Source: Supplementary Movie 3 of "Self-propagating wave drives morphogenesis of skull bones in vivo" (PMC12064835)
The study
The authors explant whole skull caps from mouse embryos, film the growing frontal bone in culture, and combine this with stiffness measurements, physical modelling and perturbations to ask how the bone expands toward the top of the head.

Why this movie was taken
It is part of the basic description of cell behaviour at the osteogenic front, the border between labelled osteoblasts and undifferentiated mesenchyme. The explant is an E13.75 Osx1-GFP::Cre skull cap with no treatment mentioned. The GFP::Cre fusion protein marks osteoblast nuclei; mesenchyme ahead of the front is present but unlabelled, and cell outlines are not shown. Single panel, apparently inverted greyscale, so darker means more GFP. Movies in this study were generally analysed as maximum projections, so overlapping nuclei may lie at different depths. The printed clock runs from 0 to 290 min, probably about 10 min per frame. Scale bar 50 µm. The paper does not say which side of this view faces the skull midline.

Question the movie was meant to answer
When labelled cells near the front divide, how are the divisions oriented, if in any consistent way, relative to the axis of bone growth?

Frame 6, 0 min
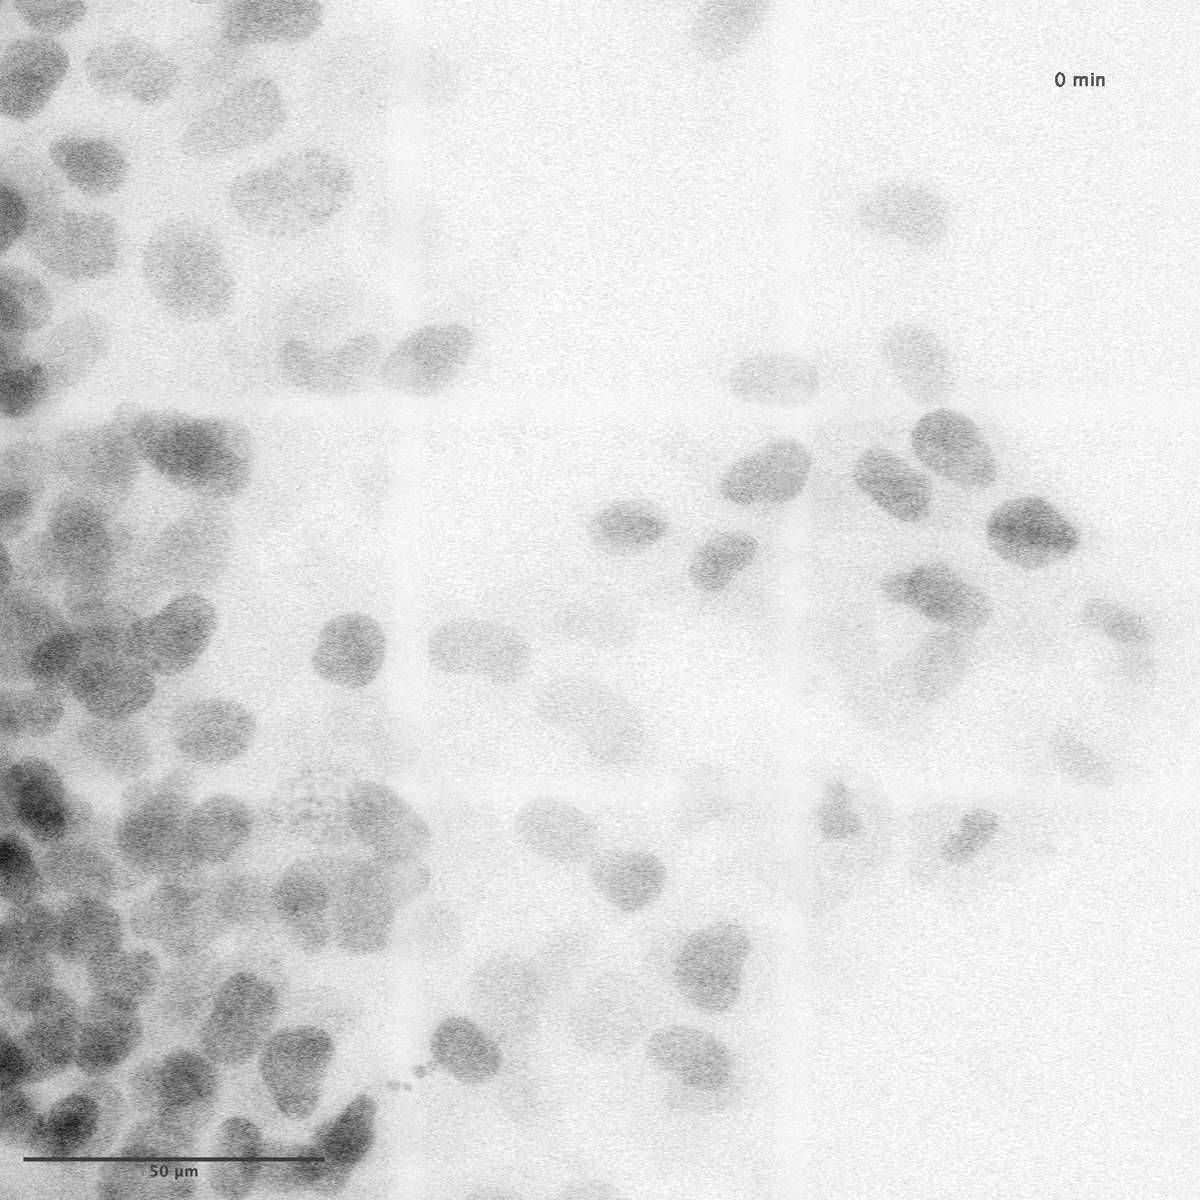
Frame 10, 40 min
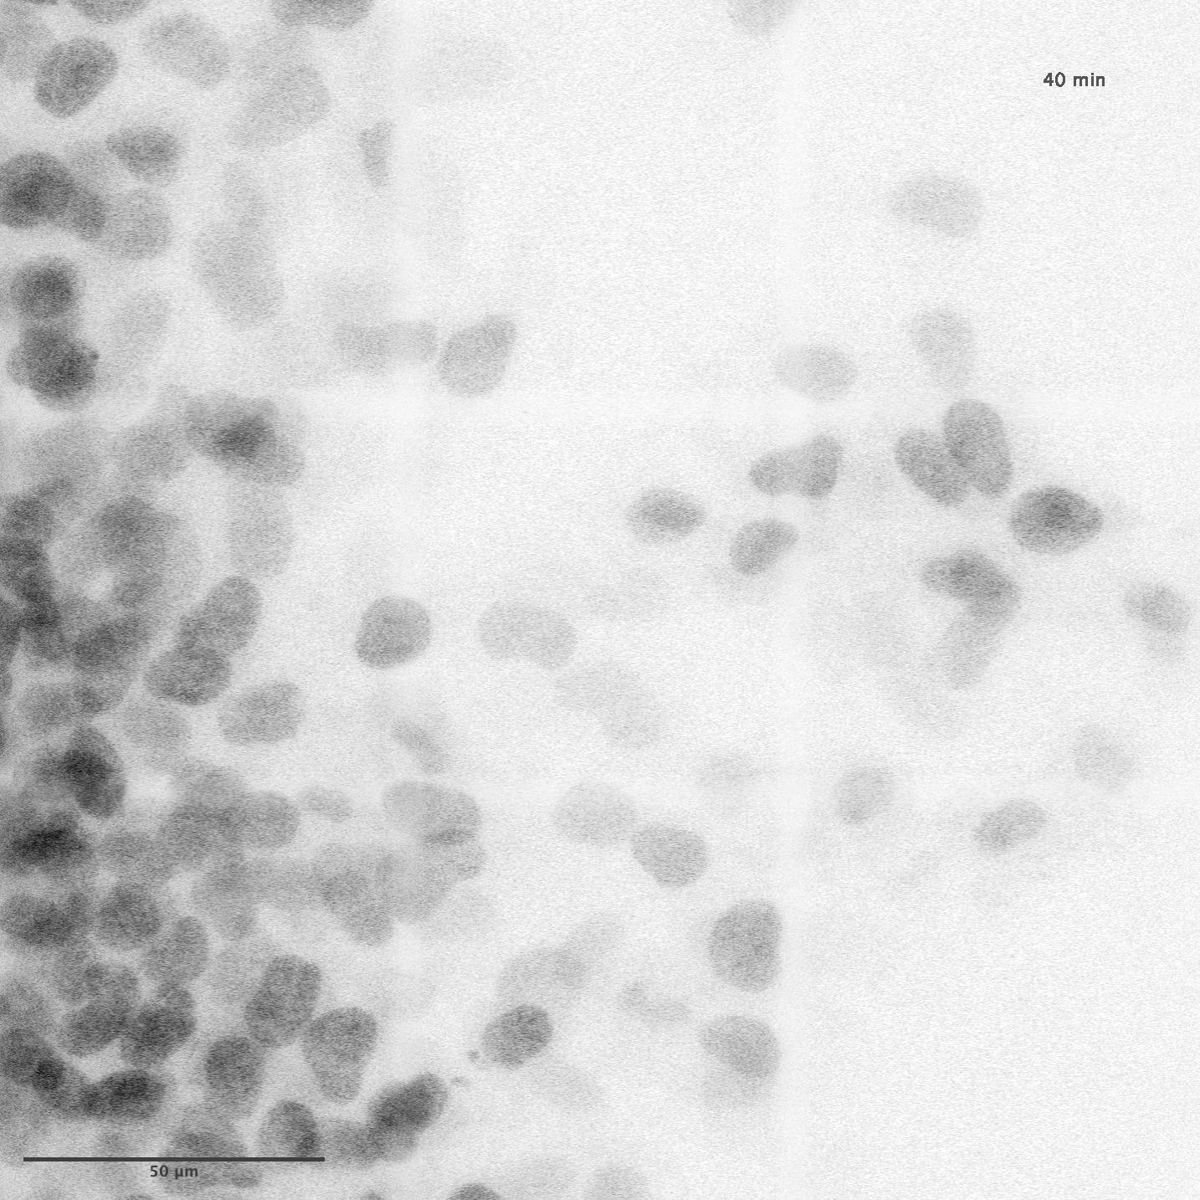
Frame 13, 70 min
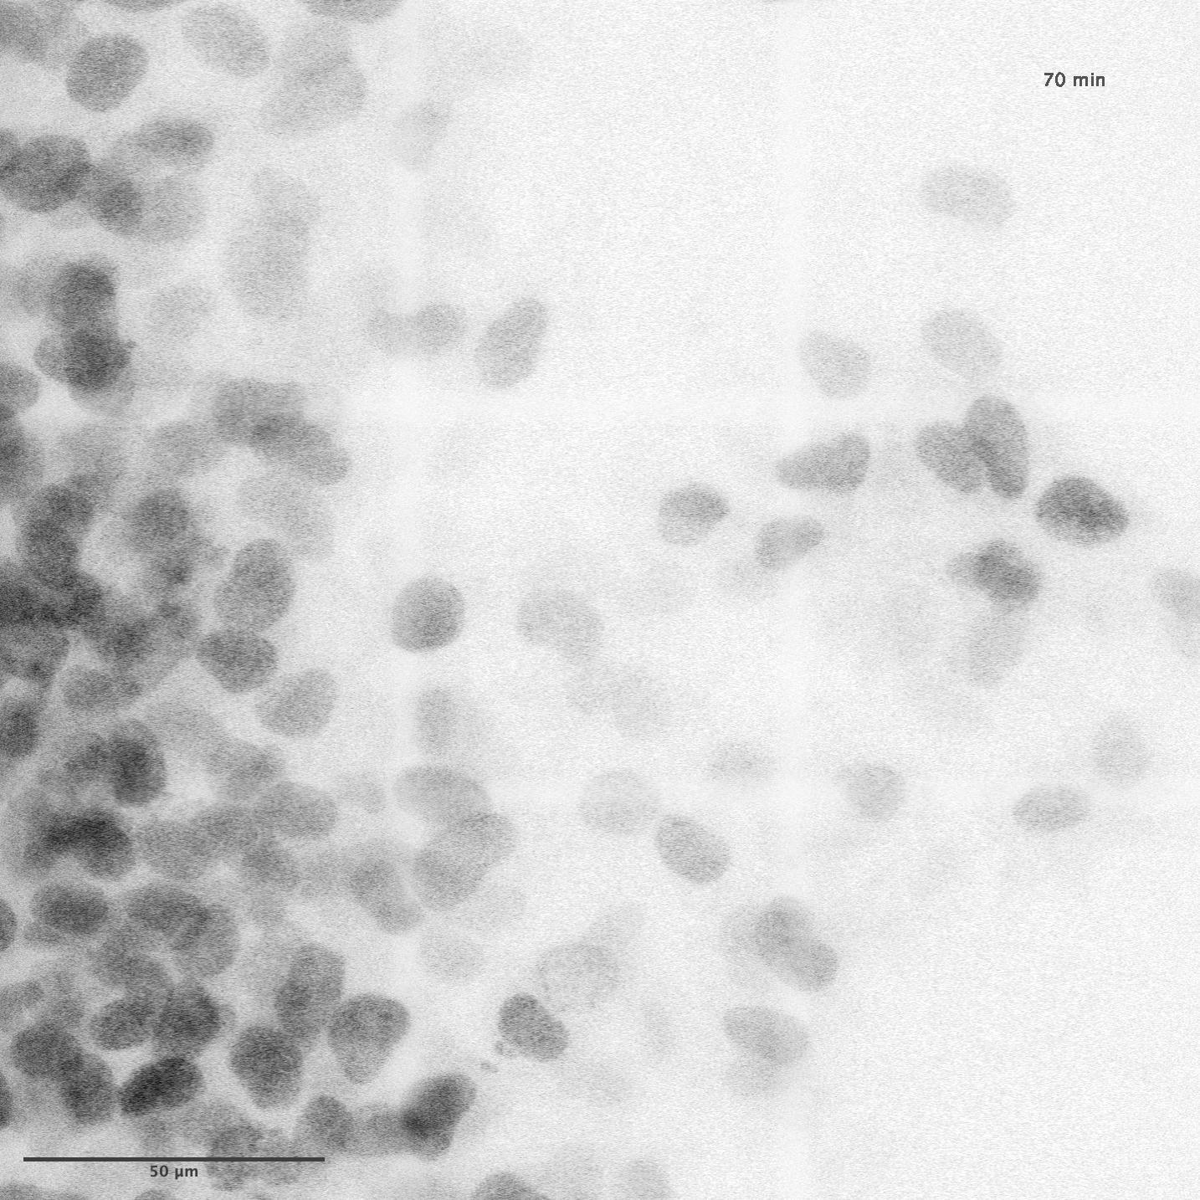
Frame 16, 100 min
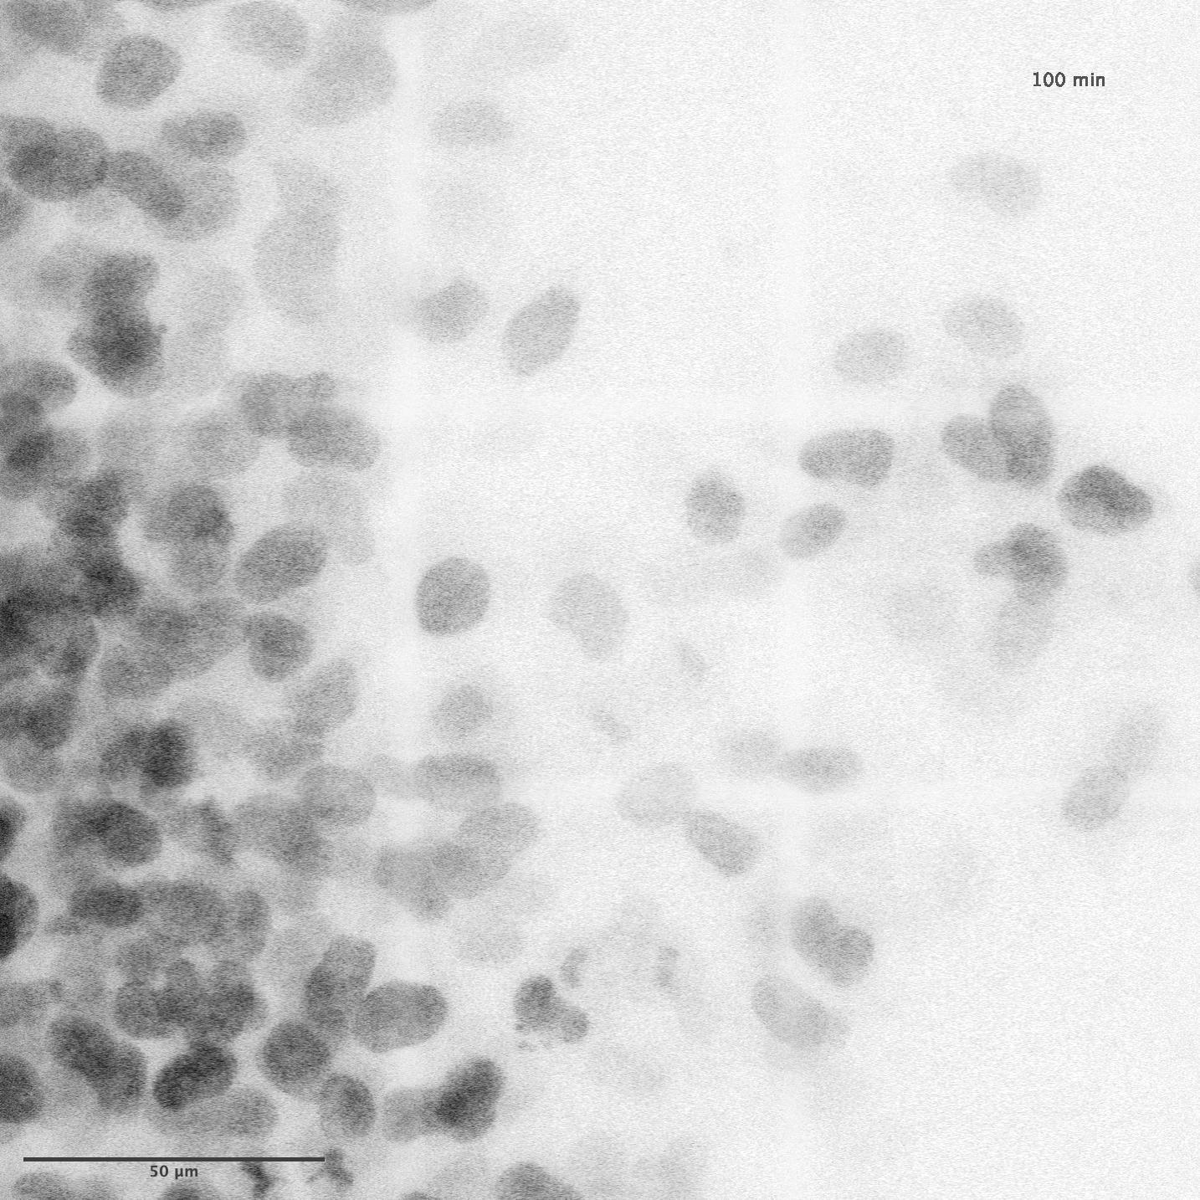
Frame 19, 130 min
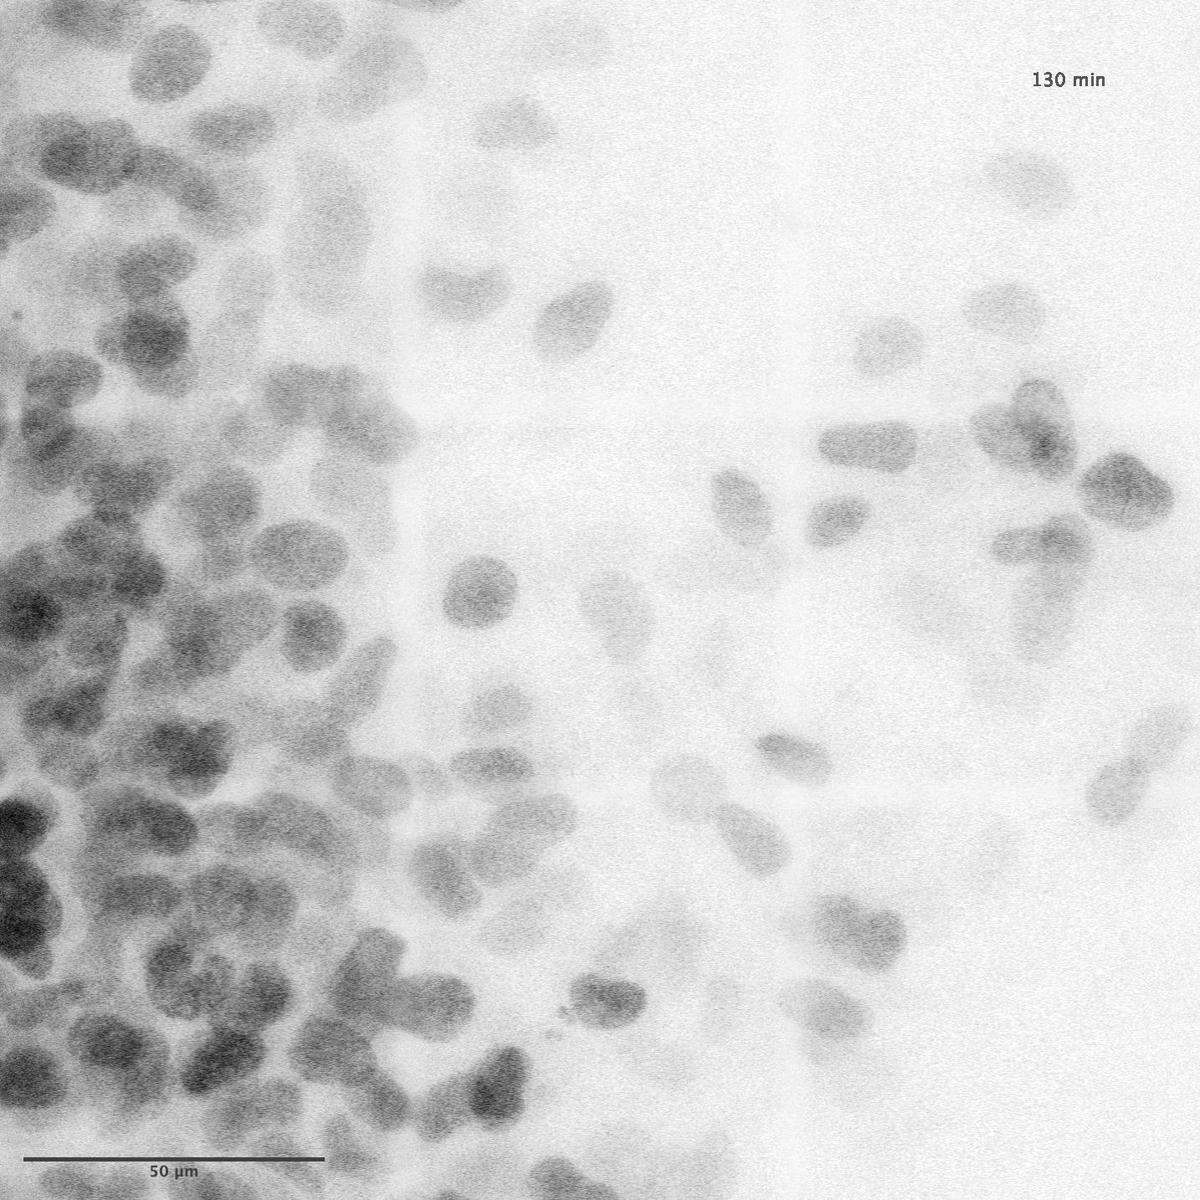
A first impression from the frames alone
Chromosome separation is biased along the presumed growth axis. Seen: most resolvable pairs separate mainly from the dense side toward the sparse side. The notes count twelve nearer the axis against one clear and two probable exceptions. Established knowledge: oriented division can place daughters along an axis and relieve stress. Inference: divisions could contribute to directional expansion, and the bias is present in isolated sparse cells as well as crowded ones, so crowding alone is unlikely to set it. This is one projected explant with an axis inferred from density.

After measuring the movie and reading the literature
Bone cell divisions align in this explant
In this movie of a growing mouse skull bone, nine of nine clearly followed cell divisions split roughly along the direction the bone is spreading, as the authors already report, but divisions in a second movie from the same paper are not aligned that way.

The tests that would settle this, per-explant angles against an anatomical midline and 3D measurement, could not be run, and the one sizeable check in another movie came out against a general bias.

Osteoblasts at the edge of the embryonic frontal bone carry nuclear GFP that outlines condensed chromosomes, so division direction can be read from the sister plates. In Movie 3, nine divisions can be followed from plate to separated sisters. All nine lie within 45 degrees of image horizontal (R 0.82, p=0.0008); with five less certain pairs, 12 of 14 do. The first reader's count is sound. Judged in randomly rotated crops the bias is weaker: 8 of 10 events within 30 degrees, p about 0.05, including a faint frame-30 event straight across the axis. GFP falls off toward 12-19 degrees and the tissue drifts toward 18.5, so growth and drift cannot be separated.

The reader's inferences go further than the pixels. Aligned divisions occur in sparse and packed tissue, but the two off-axis pairs scored for crowding are in packed tissue, so crowding is not ruled out. Stress relief and contribution to expansion are untested here.

The finding is not new: it is the movie's title, is in the Results, and is plotted in Fig. 1K-L from 862 live and 149 fixed divisions. Strain-oriented osteoblast division is known in culture (PMC4333081, PMC10366257).

Movie 4 offers three or four pairs along the axis. Movie 2 does not repeat it: of 37 divisions accepted in rotated crops, 9 lie within 30 degrees of the spreading direction and 19 beyond 60, although that tissue drifts the same way. The slight excess across the axis is not significant against the local GFP gradient (p=0.07). The difference from Movie 3 (p=0.0004) compares a hand-picked with a blind set. With two fields, variation between explants is a lead only.

The published statistic deserves a check. z=497.4 at n=862 means R=0.76; bars in Fig. 1K read by eye give 0.759 without angle doubling and about 0.29 with it. Random axial angles would give z near 350 without doubling, and Methods mention none. My inference is a real but modest average bias, with Movie 3 a strong example.

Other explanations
1. Chance or selective picking in Movie 3: hand-picked p=0.0008, blind p about 0.05; about 0.1 given the paper's pooled result. 
2. Drift or culture stretch sets the axis: mean division axis 15 degrees, drift 18.5; not excluded. Against: Movie 2 drifts toward 14 degrees at 11 um/h without alignment, and fixed caps show the bias (Fig. 1L). About 0.15. 
3. Long-axis (Hertwig) division: interphase nuclei lean horizontal, but only one of five frames is significant (R 0.06-0.63). Mother cell shape cannot be measured. Open, and compatible with the best explanation. 
4. Movie 2's lack of alignment is a sampling effect (about 0.3): top 50 detections in each of two half-movies, 0.88 um pixels, strip x=350-900 that includes interior bone, projected depth. Against: overlays show paired plates with correct angles. 
5. Crowding: the two off-axis pairs scored are in full tissue, but E and F are aligned in nearly full tissue (0.88-1.0). Too few to decide, so the reader's dismissal of crowding is not established.

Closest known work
PMC12064835 (source, opened): the same finding and movie, with far larger n. Nothing about the alignment itself is left as new. What is left is only the mismatch in Movie 2 and the undoubled-angle reading of its statistic. 
PMC4333081 (opened, passages): strain orients osteoblast division in culture via ROCK/Vangl2; applied strain, not embryonic skull. 
PMC10366257 (opened, passages): stretched MC3T3-E1 cells, cyclic group, divide along their alignment; culture only. 
PMC6381790, PMC11165716 (abstracts only): shape and stress orient division in epithelia. 
Searches in checks found nothing closer than the source.

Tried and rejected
Dark fragments at frames 28-33 near (180,1020) look pyknotic or aberrant and were excluded. The frame-6 sparse pair and the frame-16 pair cut by the scale bar were kept only as uncertain. Full-field detection of Movie 2 gave no output; a strip at coarser sampling was used. Detector bias: all 7,636 first-half Movie 2 candidates have R=0.05, small but not exactly uniform (p about 2e-10). First-half Movie 2 alone was not significant (21 strict, mean 58 degrees, R=0.35, p=0.08), and its rejected tiles had R=0.29, mean 23 degrees, p=0.18. The lenient Movie 2 set (52) gave mean 74 degrees, p=0.002, and 71 degrees from the local gradient, p=0.03. Splits by position point the same way but none reaches 0.05. Distance-to-front subsets used a poor threshold and are not relied on. Nuclear shape was inconclusive.

